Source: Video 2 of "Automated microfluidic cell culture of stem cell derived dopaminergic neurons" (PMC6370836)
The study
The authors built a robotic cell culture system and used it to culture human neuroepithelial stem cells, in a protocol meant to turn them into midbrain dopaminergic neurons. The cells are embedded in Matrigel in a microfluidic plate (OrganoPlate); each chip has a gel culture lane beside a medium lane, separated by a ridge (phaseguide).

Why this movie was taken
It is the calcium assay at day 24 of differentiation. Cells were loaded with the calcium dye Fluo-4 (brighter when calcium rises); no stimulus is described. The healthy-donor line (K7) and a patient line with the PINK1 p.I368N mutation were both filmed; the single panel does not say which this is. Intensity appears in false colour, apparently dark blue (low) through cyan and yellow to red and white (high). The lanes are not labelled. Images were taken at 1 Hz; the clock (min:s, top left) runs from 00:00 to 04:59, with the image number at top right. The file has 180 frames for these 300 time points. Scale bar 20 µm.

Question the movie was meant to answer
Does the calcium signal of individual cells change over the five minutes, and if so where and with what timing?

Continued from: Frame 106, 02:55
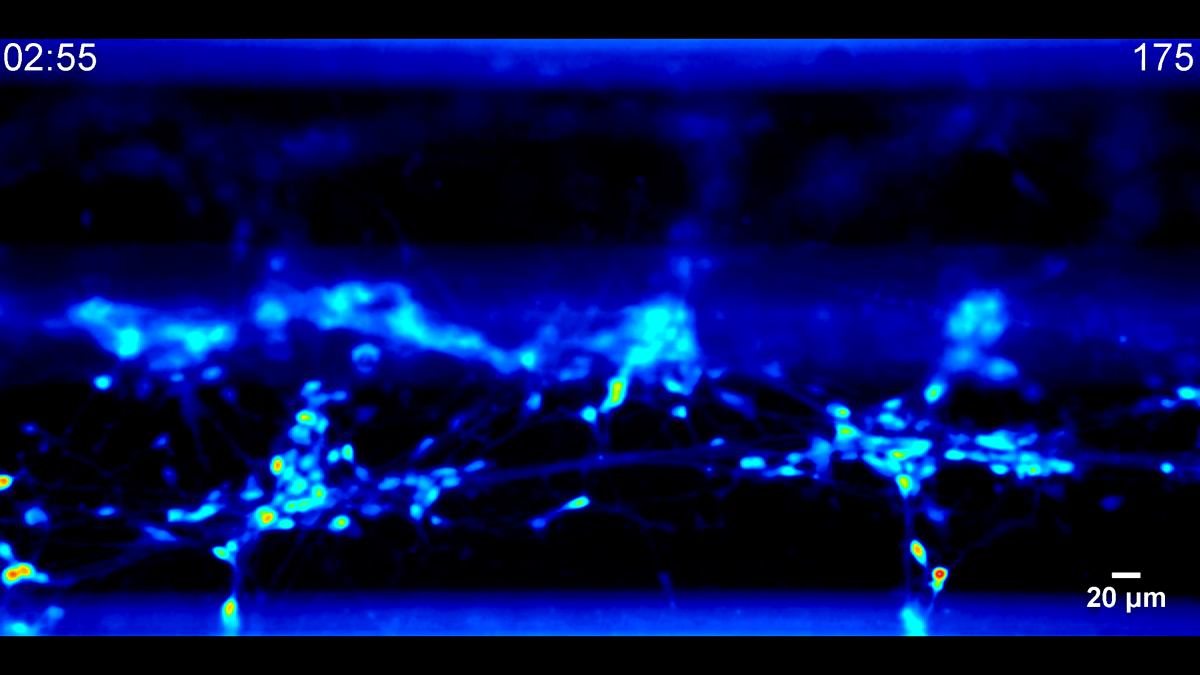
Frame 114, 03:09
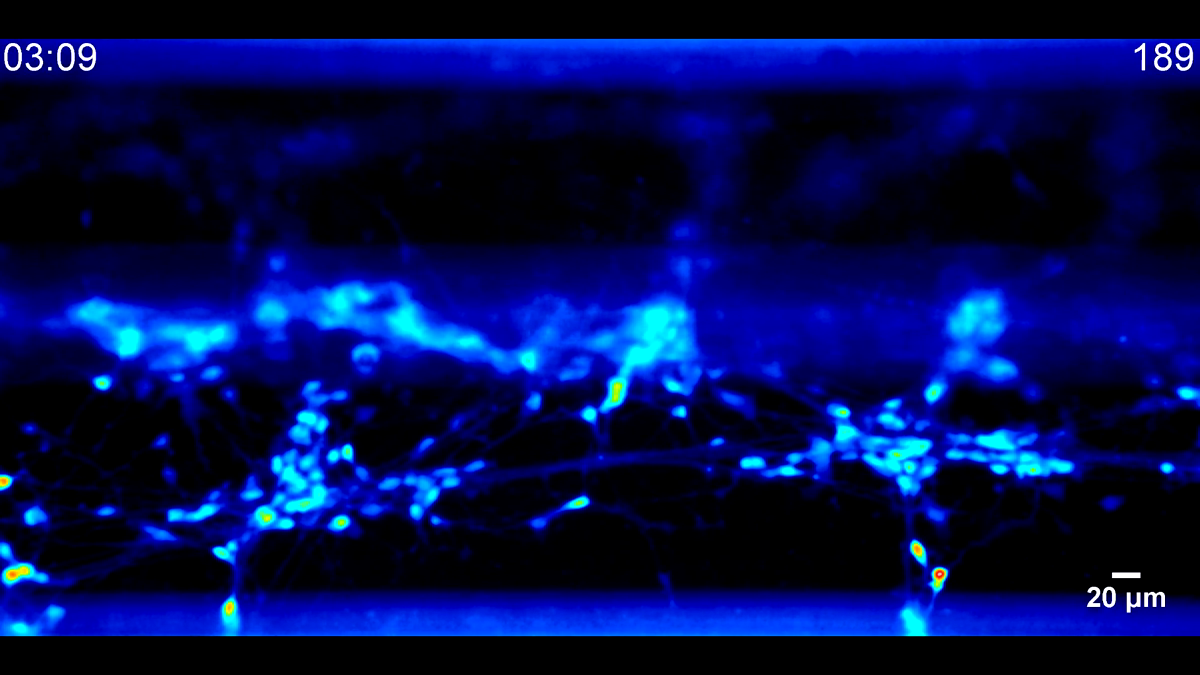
Several neurons are clearing calcium at about the same time, leaving parts of the culture briefly quieter. In the left-hand cluster, the left-edge soma and the upper soma hold their rises until about 02:57, then lose most of the extra signal by 03:02. The soma atop the right-hand group's descending process declines over a similar period. The aggregates do not fall with them, so this is calcium recovery rather than another overall dimming. A fall to half in about 4 to 6 s fits pumps, exchangers and mitochondria removing calcium once entry or ER release stops. These cells also rose together near 02:53, so falling together follows from similar clearance and needs no second shared signal.

The elongated cell at the cluster base is out of step, making a rise around 03:02 to 03:04 and still recovering at 03:07; it keeps its interval of about 20 s through the lull. The isolated soma beneath the dense aggregate also rises, at about 03:03. The round lower-corner soma eases only partly, which suggests slower clearance or continuing entry. The left-margin soma, saturated earlier, has now dropped below saturation.

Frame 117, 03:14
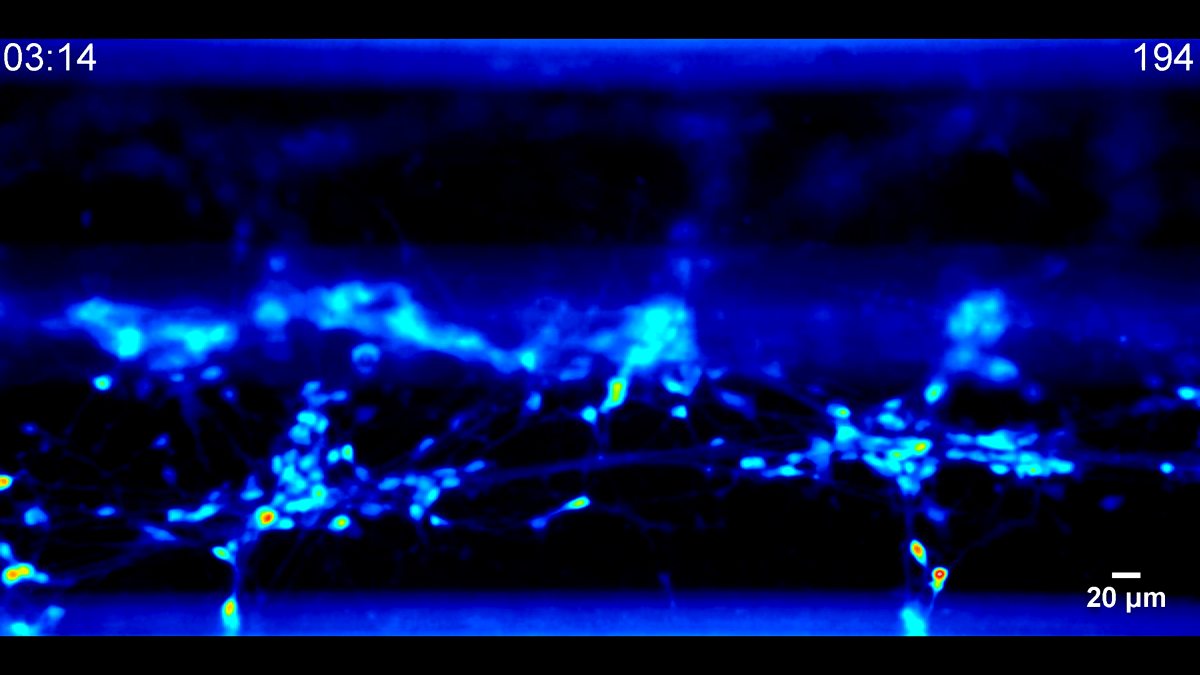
Two neurons in separate groups start new calcium rises, ending the brief lull. In the right-hand group, a soma at the right side of the compact centre is quiet through 03:10, brighter by 03:12 and brighter still at 03:14. The round soma at the left-hand cluster's lower corner climbs over the same seconds, from a level that had never fully recovered. That renewed rise favours repeated entry or release on top of a raised baseline over slow clearance alone.

Both rises build over at least two seconds, longer than the calcium step from one spike, so summed spikes in a burst or ER release are more likely. The two cells lie several hundred micrometres apart and most neighbours stay quiet. Long neurites could link them, but near-simultaneous onset in one pair, sampled this slowly, is weak evidence for a connection.

The upper and left-edge somata remain low, and the aggregates are steady, so the lull did not give way to a shared burst.

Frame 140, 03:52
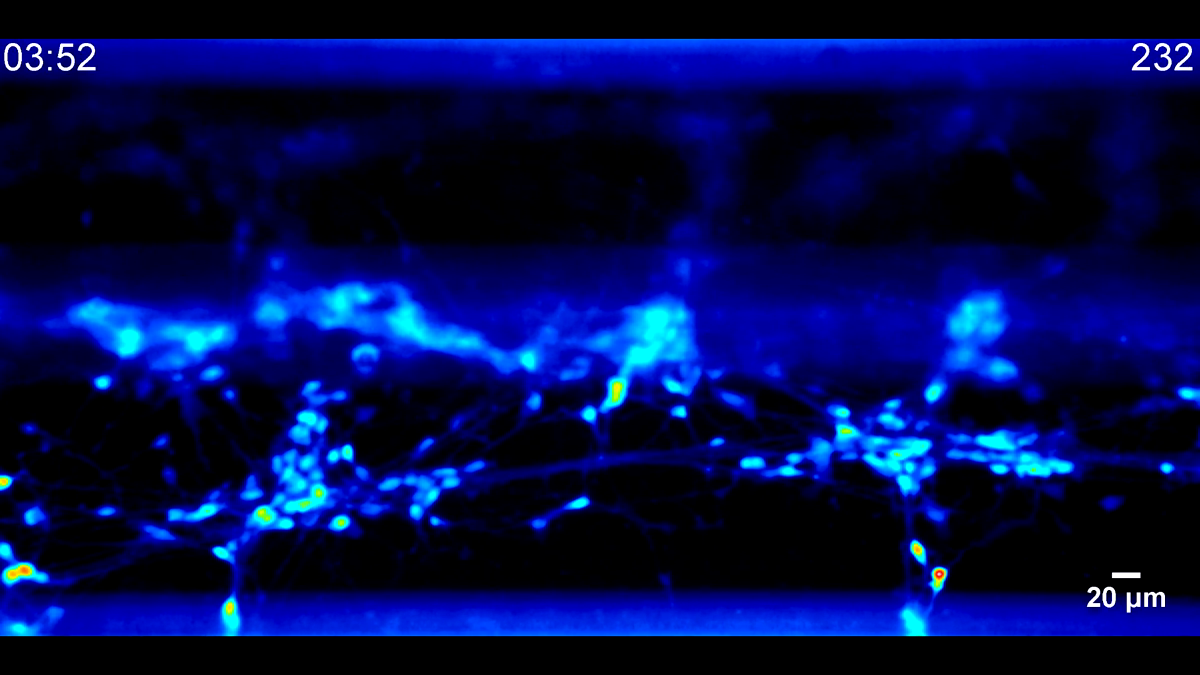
Single neurons keep cycling calcium on separate schedules, and they clear it at different speeds. The round lower-corner soma of the left-hand cluster slowly loses its 03:14 peak, taking about 12 s to fall halfway and over 20 s to settle. The elongated cell nearby starts rises at 03:23 and 03:43 and falls halfway in about 4 s each time. A small soma at the lower tip of the side group peaks at 03:20, halves in about 4 s and then recovers more slowly. Slow decline beside quick recovery suggests continuing entry or release in the round cell, or weaker extrusion or mitochondrial uptake. With the line unidentified, this cannot be linked to PINK1.

The elongated cell's onsets have now fallen 18 to 22 s apart since 02:03, so it behaves as a slow oscillator even while its neighbours change pace. The upper soma peaks near 03:34, between two of its rises, which weakens the case that one drives the other. In the right-hand group, the central soma recovers by 03:27, and so parts from the round soma it rose with. The soma atop the descending process is briefly high at 03:45. The aggregates remain steady.

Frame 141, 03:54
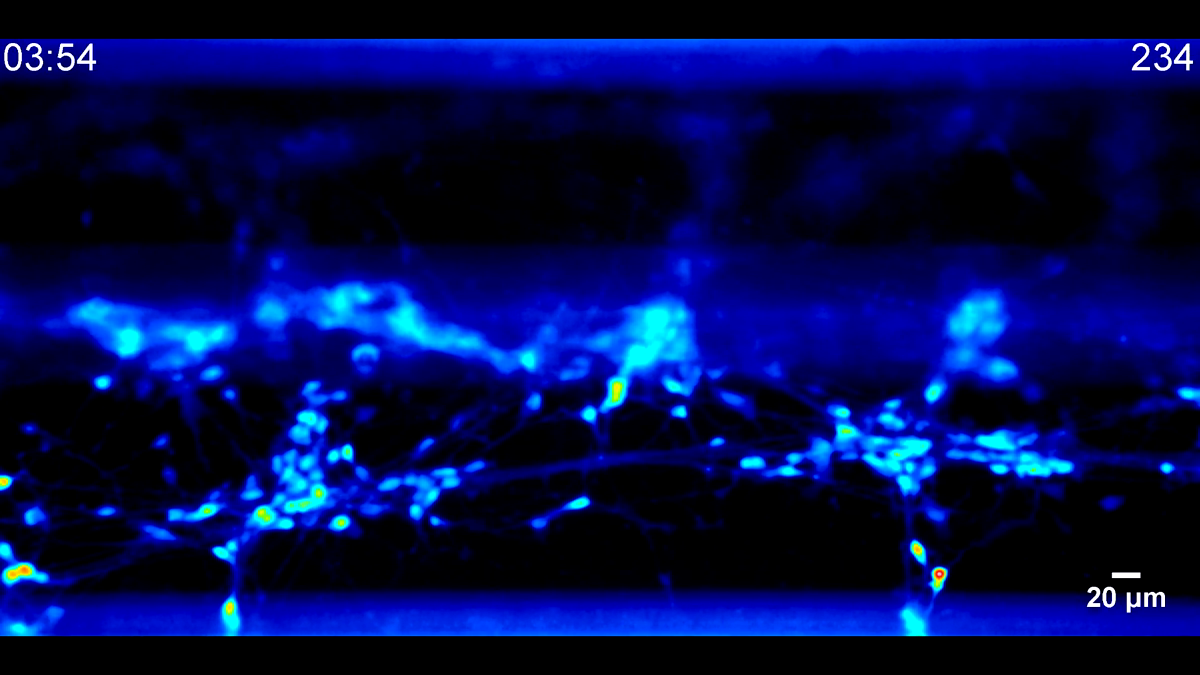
Two neurons beside the left-hand cluster are starting calcium rises, while most others change little over these two seconds. A soma on the process just left of the cluster, not the left-edge cell followed earlier, gains a brighter centre, and the small soma on the stalk below the cluster begins to brighten as well. The upper soma brightens very slightly, close to flicker. The two clear changes could be the first seconds of new transients, from a few spikes or the start of ER release, and their near-coincidence is too slight to show a connection.

The elongated cell at the cluster base eases a little at its middle, continuing its recovery, while its left end brightens slightly. Because somata overlap here, that end may belong to an adjacent neuron beginning its own rise rather than to calcium spreading within one cell.

The round lower-corner soma holds its raised level, which fits entry or release roughly balancing removal. The right-hand group and dense aggregates are steady, so nothing suggests a shared burst.

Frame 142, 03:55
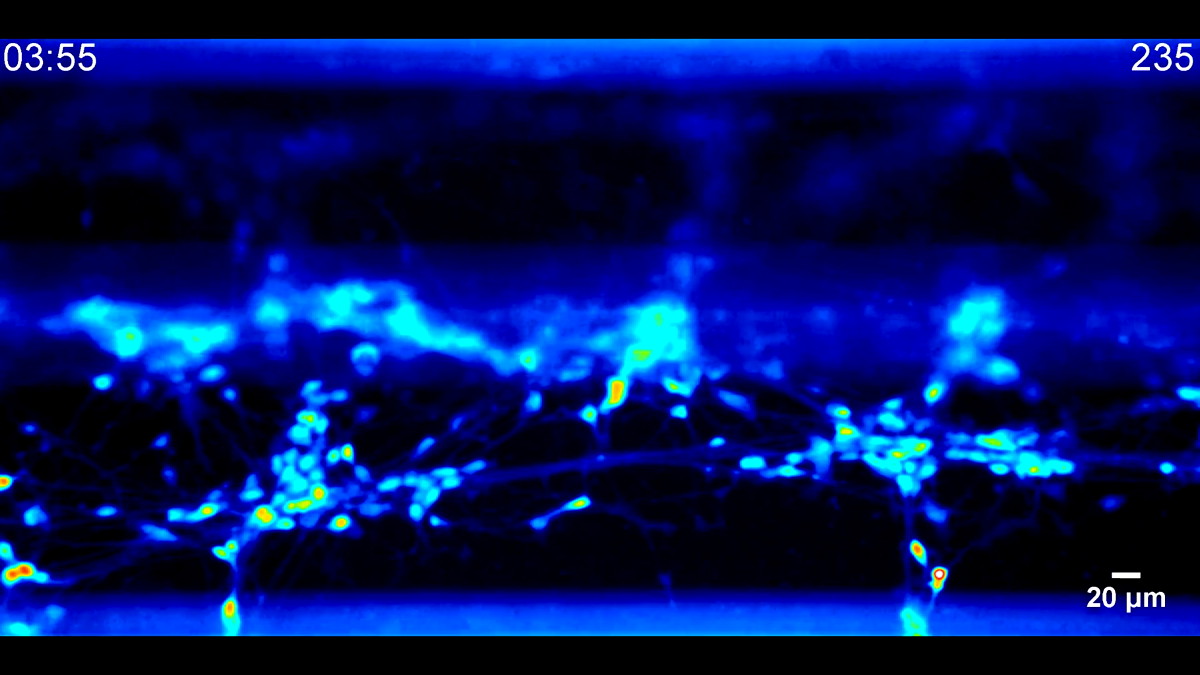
The neurons probably did not raise calcium together here, although nearly every cell brightens within this one second. The somata, the dense aggregates, the haze around them and the chip borders all gain signal at once. A network burst would raise Fluo-4 in active cells, to different degrees, and should leave the borders unchanged, so a shift in illumination or detection is the likelier cause. This is the reverse of the dimming at 00:22, and again it is not evidence of synchrony.

At least one real transient is running underneath. The small soma on the stalk below the left-hand cluster, already rising at 03:54, gains far more than its equally bright neighbours, so its calcium is still climbing. The upper soma may be doing the same. In the right-hand group, the soma at the right side of the compact centre, which rose at 03:12, brightens along with one in the adjoining row, but both gains could come from the overall shift. The already bright somata on the descending process also brighten, as a proportional gain would predict.

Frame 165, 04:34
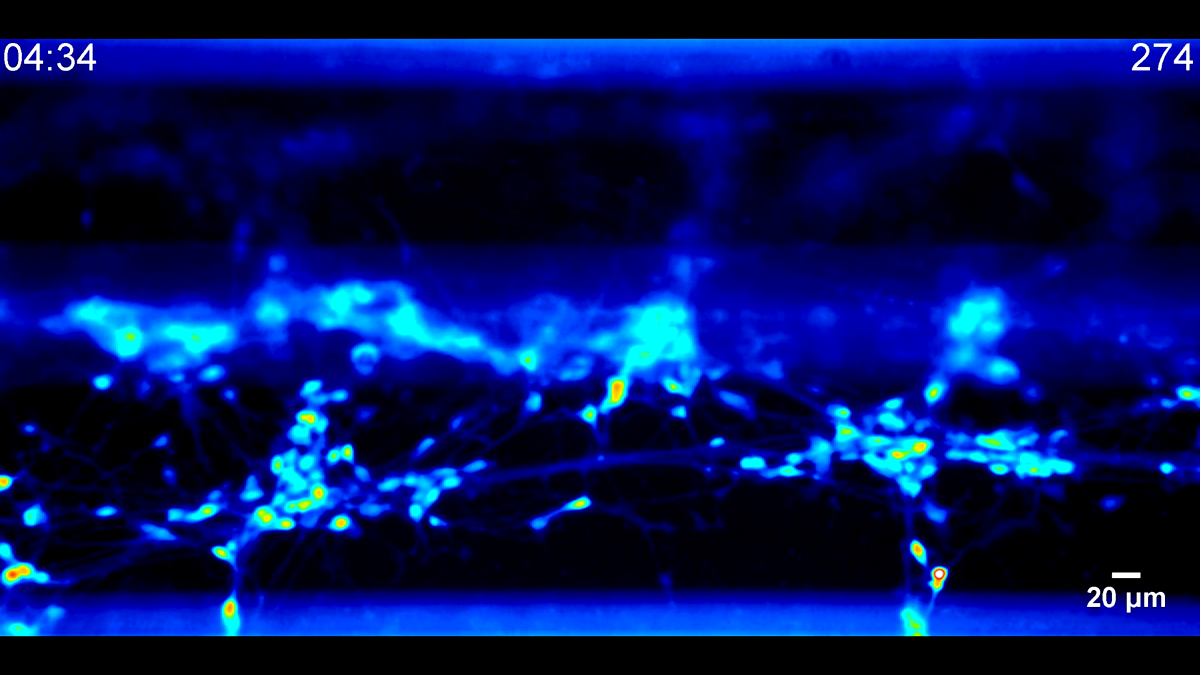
A burst of calcium rises opens this interval. Between 03:57 and 04:00 about ten somata start to rise, more than chance overlap usually gives: in the left-hand cluster the elongated cell, the upper soma, an interior soma and a small base soma; in the side group the same two neighbours that rose together at 01:47; and in the right-hand group one in the row beside the compact centre. Shared input or coupling could align them. They follow the overall brightening, so a response to stronger light, or imperfect separation from that step, is also possible.

The elongated cell then rises again at 04:13 and 04:25, gaps of 12 to 17 s instead of about 20 s, without fully recovering. The left-edge soma is high at 04:09, low by 04:20 and high again at 04:27, this time with the elongated, upper and small base somata, as near 02:05. Such repeats suggest weak local coupling.

In the right-hand group, the soma at the right side of the centre is high at 04:20 and again at 04:34, when a close neighbour is also raised. A neuron at the far right margin makes two modest rises, at 04:18 and 04:33, and a smaller cell beside it a proportionally much larger one at 04:27. The aggregates stay mostly steady, and most cells do not join the 03:57 rises.

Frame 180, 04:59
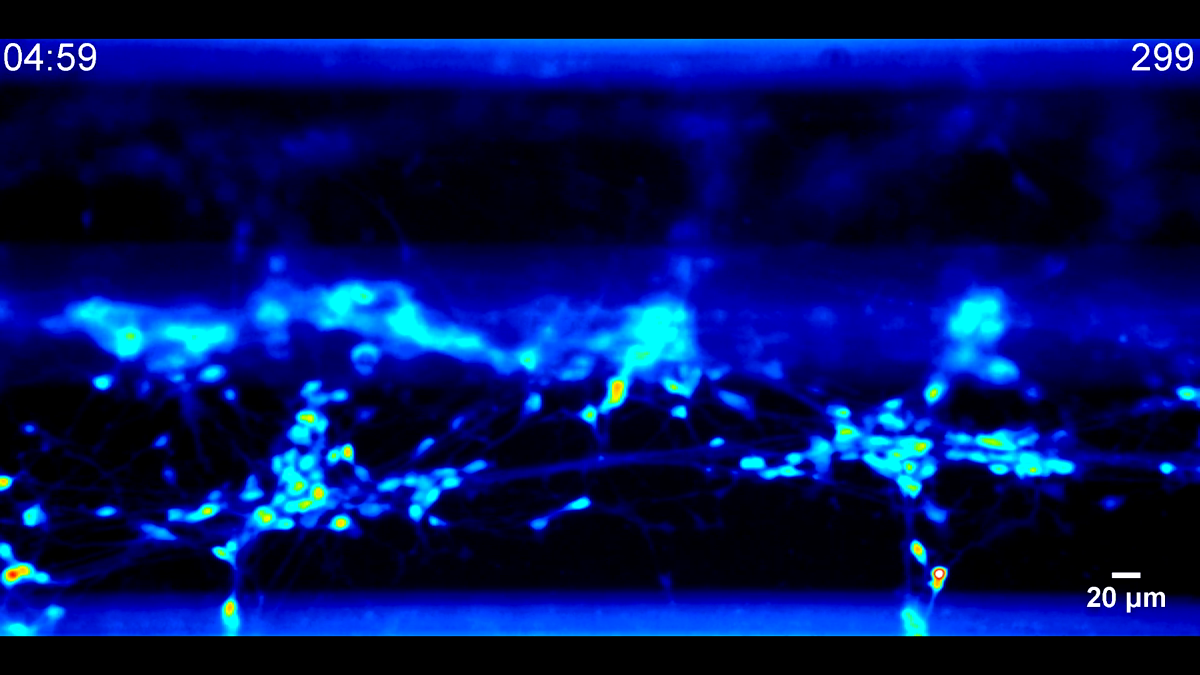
Individual neurons are still cycling calcium as the recording ends. In the right-hand group, the two neighbouring central somata raised at 04:34 hold until about 04:37, then largely recover by 04:47, one with a small rebound at 04:40. They have mostly risen at different times before, so this overlap is weak evidence for coupling. As they fall, the soma atop the descending process rises by 04:42, peaks near 04:44 and largely clears by 04:54. That order could reflect transmission, but one sequence cannot exclude chance.

The far-right-margin neuron and the lone bipolar cell between the groups lose their raised calcium over about 10 s, so neither is overloaded, and the margin cell rises again at 04:55. In the left-hand cluster, an interior soma is briefly high near 04:42, while the elongated cell rises at 04:40 and 04:50, now 10 to 15 s apart. In the last two seconds at least four somata start new rises, among them the upper soma, the interior soma and the central right-hand one.

Over five minutes, many somata outside the aggregates showed repeated, mostly staggered transients, irregular in most cells but rhythmic in one, probably from bursts or ER release. No culture-wide burst appeared, and neither dopaminergic identity nor a PINK1 effect can be judged from this movie.

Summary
These human neurons, and probably some progenitors, form dense aggregates and looser clusters linked by neurites in Matrigel. Without any described stimulus, many somata repeatedly raised and cleared calcium. Most rises took one to a few seconds and most falls about 5 to 15 s, with half lost in about 4 to 6 s, which fits bursts of spikes or ER release followed by removal by pumps, exchangers and mitochondria. The elongated cell at the left-hand cluster's base rose at least 15 times: irregularly at first, about every 20 s from 02:03 to 03:43, then every 10 to 17 s. The cluster's round lower-corner soma jumped at 02:37 and 03:14, took about 12 s to fall halfway and stayed raised, so clearance or continuing entry differs between cells. About ten somata began rises between 03:57 and 04:00, just after an overall brightening. The aggregates stayed mostly steady. The culture-wide shifts at 00:22 and 03:55, and a faint one at 01:42, also changed the cell-free gel and chip borders, so they were probably optical.

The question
Yes: individual neurons change their calcium during the five minutes. The movie answers this clearly for many somata in the loose clusters and along processes, but only partly for exact timing. One left-hand soma rises between 00:12 and 00:15 and fades by 00:20. The elongated cell is high at 01:00 and low by 02:17, and the central right-hand soma is high at 02:17 and lower by 03:52. Repeat intervals range from about 10 to over 30 s. Onsets are mostly staggered, about as often coincident as chance predicts except near 03:57, and there is no culture-wide burst. The file keeps one image every 1.7 s on average, so spikes and the order of near-simultaneous onsets are lost, and out-of-focus light may hide events in the aggregates.

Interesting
First, the elongated cell keeps time: six onsets from 02:03 to 03:43 fall 18 to 22 s apart, then the interval shortens. The rhythm is fairly certain, its cause is not. ER release drives slow calcium oscillations in striatal neurons (PMC6927941); intrinsic bursting is the alternative. Tetrodotoxin and ER-store blockers, with faster imaging, would separate them.

Second, two somata of the side group, about 20 µm apart, jump together at 01:47 and 03:57, and the elongated, left-edge and small base somata rise within a few seconds of each other near 02:05 and 04:27. This hints at local coupling; low to moderate confidence. In stimulated cultures of a human mesencephalic line, gap junctions rather than synapses synchronise calcium (PMC12607754). Both joint jumps of the pair also come within 5 s of an overall brightening, so a response to light is possible. Gap-junction and synaptic blockers, and deliberate light steps, would test this.

Third, some bright neurons drift over minutes. From 01:00 to 03:52 the left-margin soma falls while the lower soma on the right-hand descending process rises. Resting calcium may be changing, but dye loss, bleaching or focus could contribute; moderate confidence. A ratiometric dye with a viability stain would test this.

